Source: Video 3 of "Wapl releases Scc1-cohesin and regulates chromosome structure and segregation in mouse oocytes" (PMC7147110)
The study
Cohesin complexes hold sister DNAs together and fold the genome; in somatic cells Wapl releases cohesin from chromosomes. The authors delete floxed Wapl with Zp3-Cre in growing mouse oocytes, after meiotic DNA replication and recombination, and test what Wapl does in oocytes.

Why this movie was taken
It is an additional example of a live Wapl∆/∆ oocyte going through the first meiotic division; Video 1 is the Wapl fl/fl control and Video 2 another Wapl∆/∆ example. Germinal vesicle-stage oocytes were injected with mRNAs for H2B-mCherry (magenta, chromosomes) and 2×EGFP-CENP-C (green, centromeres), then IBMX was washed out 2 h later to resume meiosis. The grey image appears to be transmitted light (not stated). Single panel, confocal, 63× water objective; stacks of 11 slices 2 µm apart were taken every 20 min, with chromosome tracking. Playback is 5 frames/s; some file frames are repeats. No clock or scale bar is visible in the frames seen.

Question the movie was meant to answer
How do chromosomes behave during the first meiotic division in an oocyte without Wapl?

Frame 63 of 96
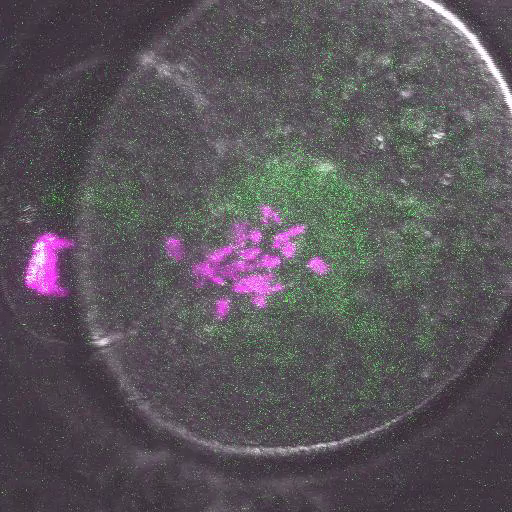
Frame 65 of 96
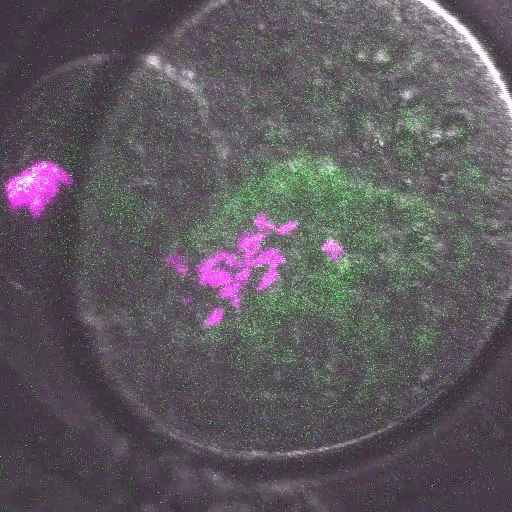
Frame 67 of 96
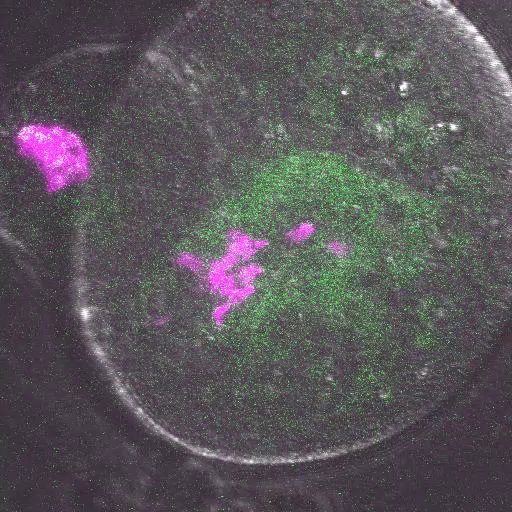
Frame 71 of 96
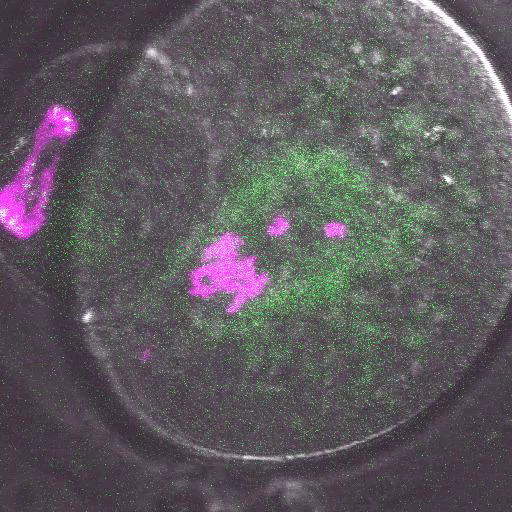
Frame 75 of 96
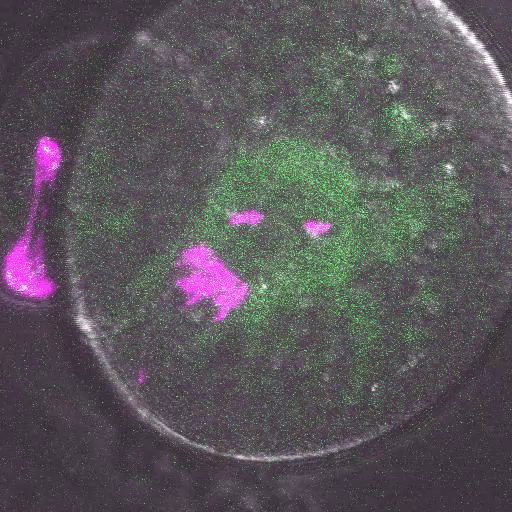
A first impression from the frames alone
The retained chromosomes move as a body toward a new stretch of cortex, away from the polar body. Seen: beneath the repeated opening and closing of the group there is a slow net displacement. The retained group starts deep in the oocyte at frame 63. By frame 95 it lies clearly nearer the cortex on the side away from the polar body contact, having closed roughly a third of the distance. The notes describe the shape changes but not this drift. Established: a mouse MII spindle normally forms already close to the cortex, because MI spindle migration placed it there. Inference: this oocyte separated its homologues from a central position, so its second spindle may be making the actin-dependent cortical journey that the first spindle did not complete, leaving the deep strays behind. Drift of the cell in its window could contribute, but the distance is judged against the oocyte's own outline.

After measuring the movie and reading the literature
Retained egg chromosomes settle nearer the cell edge
After the first meiotic division of this one mouse oocyte without Wapl, the chromosomes kept by the egg shift over about four to five hours from deep in the cell towards its edge, beside the polar body, and two out of two measured control oocytes show a similar approach.

The cause is untested: there is no tubulin or actin probe, no inhibitor and no 3D series. What follows concerns position only, in one Wapl-deleted oocyte compared with four other measurable movies.

This oocyte divides far from the cortex and leaves a large polar body overlapping the egg in projection. The first reader saw the egg's chromosomes creep towards new cortex and proposed that the second spindle was making the journey the first one missed.

The movement is real. With duplicate frames removed, the retained mass lies 161 px from the nearest outline at frame 63 and 87 px at frame 85, then stays at 85-91 px. That is 45%, roughly 10 um by the Fig. 1C bar. After outline alignment the mass still travels about 83 px, while distant granules move only about as much as the outline, by a tracker that passed a synthetic test. In-plane rotation has the wrong sign, and most of the motion is a slide along the polar-body contact with little change in depth from it. Out-of-plane rotation and local flow near the chromosomes remain open.

Two parts of the story fail. The strays are not left behind; they travel as far or farther. And the approach is not special to this cell: 2 of 2 controls show it, V4 from 135 to 87 px and V1 from 100 to 59 px. Nor is it universal: Wapl Scc1-deleted V5 stays near 106 px, and Wapl-deleted V6 goes from 111 to 115 px while sliding sideways. V2 is not testable. The movies were not matched for time since anaphase.

The best explanation, at about 70%, is normal positioning of the second meiotic chromosomes beside the cortex, here starting deeper. That a spindle carries them and actin drives them is inference.

The paper's stills of this oocyte stop at anaphase; other live stills, Review Figure 1 and the passages found do not address later position.

The nearest paper opened shows that spindles entering anaphase centrally can migrate late and compensate for failed early migration. A second spindle anchored to cortex by Ran-GTP, Cdc42 and Arp2/3 activity is established, and migration between the two metaphases has been studied in pig oocytes. What is left is a single-oocyte track of a known kind of behaviour, of low interest unless a 3D series shows that a central first division lengthens the later journey.

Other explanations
1. The reader's delayed, compensatory actin-driven journey as something distinct from normal positioning: about 12%. For: central anaphase, large polar body; no approach in V6, whose division was nearer the cortex. Against: 2 of 2 controls also approach; strays not left behind; no actin or tubulin data.
2. Drift or chromosome tracking of the window: under 3%. Against: about 83 px remains after alignment.
3. Rotation changing the projected distance: about 7%. For: the contact chord turns about 11 degrees; out-of-plane rotation cannot be excluded. Against: in-plane sense is wrong; distant granules move only with the outline.
4. Local cytoplasmic flow, or pushing by the large polar-body contact: about 8%. For: strays and mass move left together, near-chromatin windows shift the same way, and the mass slides along the contact; V6 also slides sideways without approaching. Against: distant granules do not co-move; the near-chromatin test is contaminated.

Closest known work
Nearest: PMC6168559 (opened passages), Wei et al. 2018, mouse oocytes. Spindles entering anaphase I centrally can still migrate to the cortex after anaphase onset and compensate for failed earlier migration; it cites Arp2/3 flow in metaphase II. Same: a late journey to the cortex. Differs: it precedes furrowing, with inhibitors; here the motion follows polar-body formation, in a Wapl-deleted oocyte.
PMC3690527 (opened passages): retained chromosomes promote a cortex-anchored metaphase II spindle; Ran-GTP, Cdc42, N-WASP and Arp2/3 streaming. Same: expected end state. Differs: no tracking after a central division in the passages read.
PMC10886677 (opened passages): pig oocytes, spindle migration between the two metaphases depends on PAK1 and actin. Differs: species, fixed cells, inhibitor.
PMC3128265 (opened passages): oocytes with blocked spindle positioning can divide symmetrically. Differs: no later cortical approach in the passages read.
PMC4074394 (not opened; abstract opening): large polar bodies after DMSO.
Left as new: only a single-oocyte track of the approach after a central division with Wapl deleted.

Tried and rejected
Circle fit to the oocyte failed in several frames because the polar body deforms the outline; replaced by a traced outline checked on overlays. Near-chromatin flow tracking was contaminated and cannot decide. 'Strays left behind' rejected. Uniqueness to this oocyte or to Wapl loss rejected by controls. A universal approach also rejected: V5 and V6 show none. The first V5 value, 67 px at frame 68, was taken while the furrow still indented the egg and was not used as a baseline; from it, V5 would move away. V6 values up to about frame 83 may include the chromatin bridge.

